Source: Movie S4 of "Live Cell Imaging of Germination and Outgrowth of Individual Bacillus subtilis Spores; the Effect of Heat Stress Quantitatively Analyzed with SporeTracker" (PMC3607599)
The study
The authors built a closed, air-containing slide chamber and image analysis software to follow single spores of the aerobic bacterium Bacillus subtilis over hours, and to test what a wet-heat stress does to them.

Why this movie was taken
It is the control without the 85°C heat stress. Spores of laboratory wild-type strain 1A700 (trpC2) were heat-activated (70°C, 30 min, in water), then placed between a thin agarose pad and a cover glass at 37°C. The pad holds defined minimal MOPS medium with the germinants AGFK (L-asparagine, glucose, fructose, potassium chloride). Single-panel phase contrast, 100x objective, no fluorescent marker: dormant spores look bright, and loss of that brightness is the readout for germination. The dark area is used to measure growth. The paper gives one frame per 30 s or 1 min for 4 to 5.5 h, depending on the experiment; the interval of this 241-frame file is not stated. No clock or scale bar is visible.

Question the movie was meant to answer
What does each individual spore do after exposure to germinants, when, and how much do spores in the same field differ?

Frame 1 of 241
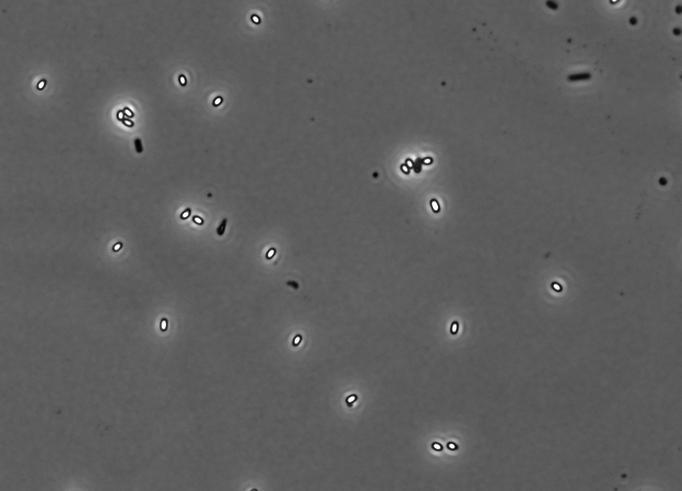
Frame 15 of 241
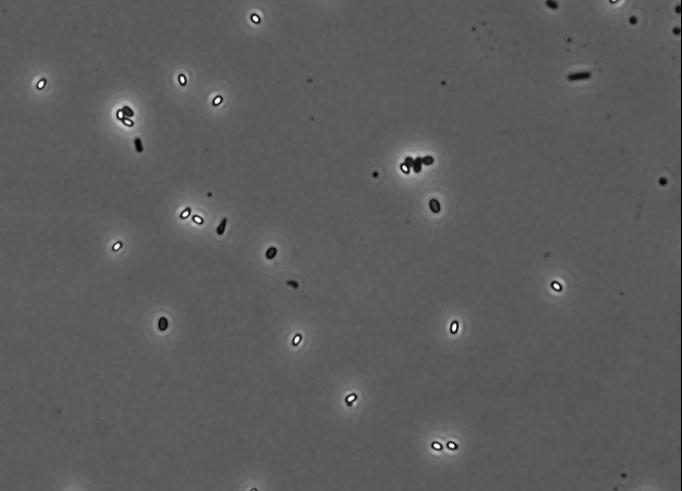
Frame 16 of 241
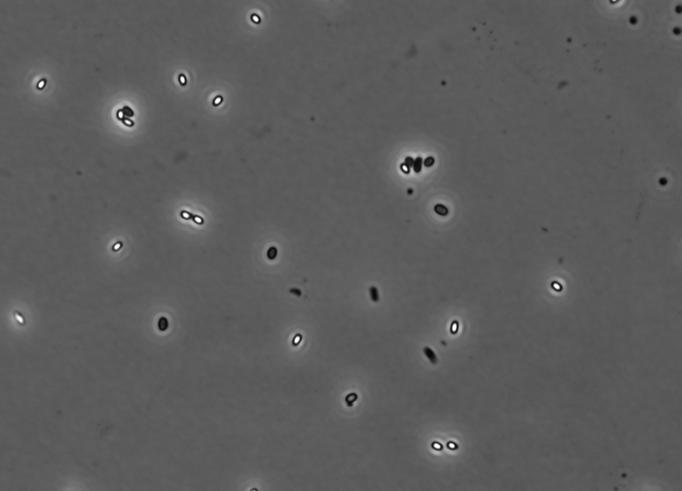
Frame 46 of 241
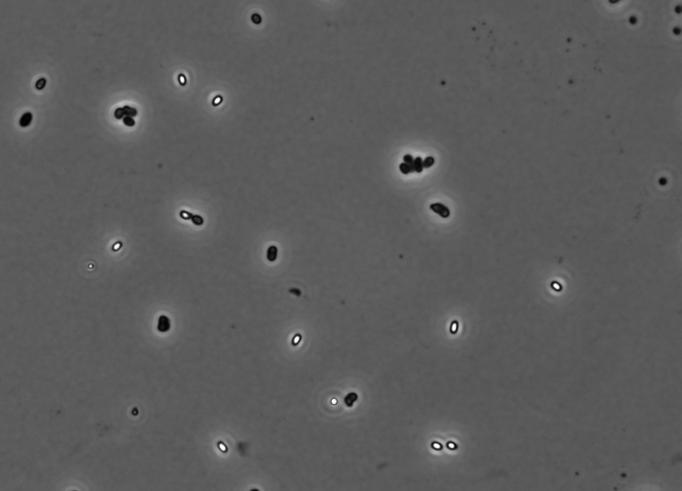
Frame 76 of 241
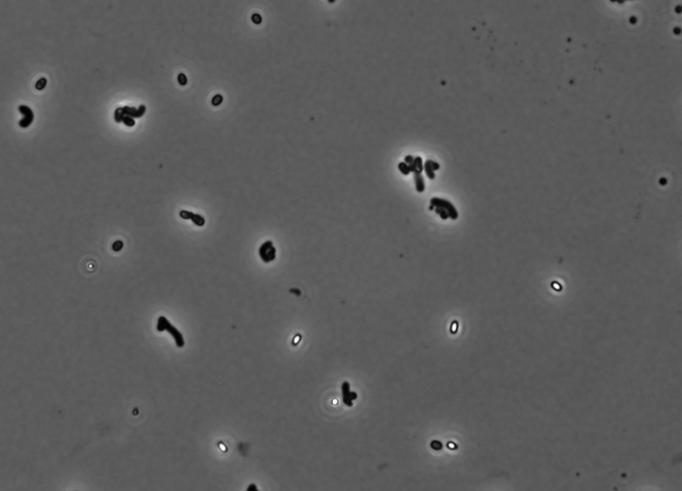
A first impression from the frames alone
Late germinators also appear to take longer from germination to outgrowth. The notes treat germination lag and outgrowth delay as largely separate sources of variation, but their timings suggest a link. The lower-left single was dark by about frame 6 and lengthened from about 51. The lower-centre spore went dark at 16 and emerged at about 66-76. One of the central-left pair went dark at 28-29 and emerged at about 91-96. The far-left spore went dark at 44 and emerged at about 161. Spores that darkened at 50-55 emerged at about 136-151, and the one that darkened at 66 emerged at about 178-189. The interval therefore grows from roughly 45-60 frames in early germinators to roughly 90-120 in late ones; the top spore (29 to about 216) is an outlier. Inference: a hidden spore property, such as core reserves, maturation state, coat or cortex permeability, or damage from heat activation, could slow both steps. Independent, additive delays would not give this trend.

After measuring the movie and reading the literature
Late-waking spores also take longer to emerge
In one field of bacterial spores, 8 of 9 spores that woke early burst out as rods soon afterwards, while all 6 followed that woke late and later emerged took about twice as long; why is untested.

The cause cannot be settled here: no second unheated field exists among the files, and nothing in the movie reports what is inside a spore. What can be settled is whether the pattern is there.

A dormant spore returns to life in two steps: it germinates, seen as loss of brightness, and later bursts from its coat as a growing rod. Of 15 spores followed through both steps, 9 germinated before frame 30, and 8 of these needed 37-60 more frames to emerge. All 6 that germinated from frame 37 onward needed 84-112. Rank correlation is 0.79 for all fifteen, and 0.66 to 0.83 in isolated spores at uniform thresholds.

Several results weaken it. The top spore darkened at 28 yet emerged only at about 214-216. Within the late group there is no trend, so the pattern is a step rather than a slope, and I placed the dividing line after seeing the data. With isolated spores alone the bootstrap interval includes zero. The far-left spore's higher thresholds were crossed when it touched a colony; without it the correlation at 1.5x is 0.76, worked by hand.

Worsening conditions are the main environmental rival. Late spores elongated more slowly at first, and colonies slowed near frames 95-140. Two colonies then sped up while late spores were emerging; a third measured slow at the end. I favour a difference between spores, at about 45%. Larger dormant spores tended to be quicker in both steps, but this hangs largely on two spores, and those that never germinated were not small.

Heat-treated Movie S5 shows no trend, with four spores over a narrow range.

The source paper, in the passages and figures opened, gives each stage separately; Fig 6 was not viewed. Its Fig 4 marks the top spore as not growing out within 5 h, although at about two minutes per frame it emerges near 7 h.

The same group later asked this question in rich medium, found r = 0.36 and concluded no correlation (PMC6002552). Spores formed early are known to germinate faster and grow out more often (PMC5754360). What is left as new is a positive relation in one minimal-medium field. Many more fields, followed beyond 5 h, would settle it.

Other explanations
1. Chance in one field, with a weak true correlation: about 30%. For: isolated-only bootstrap includes zero; cut-off chosen after seeing the data; r = 0.36 and 'no correlation' in PMC6002552. Against: pooled permutation p 0.0003, though touching spores are not independent.

2. Conditions worsening with clock time (nutrient, oxygen, light): about 20%. For: three late spores elongated at 50-65 frames per doubling at first, against 20-39 in four early ones; colonies slowed around frames 95-140 (34-56 frames per doubling), and the lower-centre colony measured slow again at the end (64 and 118 at windows starting 185 and 200), which may be its crop or a real slowing. Against: the lower-left and large colonies sped up to 22-36 frames from window 155 on, and the top spore grew at 29 frames per doubling at frames 208-225.

3. Clumping or neighbours: about 3%. Isolated early spores were equally quick, 40-47 frames.

4. Measurement artefact: about 2%. The far-left merge is one real case and removing it leaves the trend. The disturbance at frames 15-16 moved loose objects and reoriented a few spores; net drift is under 3 pixels.

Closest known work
Nearest: PMC6002552 (opened). Same group and method family, heat-activated B. subtilis with AGFK in TSB agarose; asks whether start of germination correlates with burst time in untreated spores, reports r = 0.36 and concludes no correlation. Left as new here: a positive relation in minimal medium, in one field of 15 spores, with a step-like split. I did not view its scatterplot.

PMC5754360 (opened): early-formed B. subtilis spores germinate faster and grow out more often, a memory partly through alanine dehydrogenase. Same idea of a shared hidden property; it uses L-alanine and class frequencies, not the germination-to-burst interval per spore in the passages read.

PMC3607599 (source, opened): separate distributions only. It cites Stringer et al. on C. botulinum, which I did not open.

PMC7407067 (opened) and PMC6279783 (opened): nothing found on this with the words searched.

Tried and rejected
Automatic tracking in clumps (components merge) was replaced by reading by eye. At least two spores of the larger clump were left out because rods could not be assigned to parents. UL2's trace stopped at frame 175 near a touching rod, so it was read by eye. A spore that drifted in already dark at about frame 16 was excluded. Worsening conditions were tested with colony growth and only partly excluded. Dormant size is only suggestive. Searches for a paper reporting the positive correlation found none.

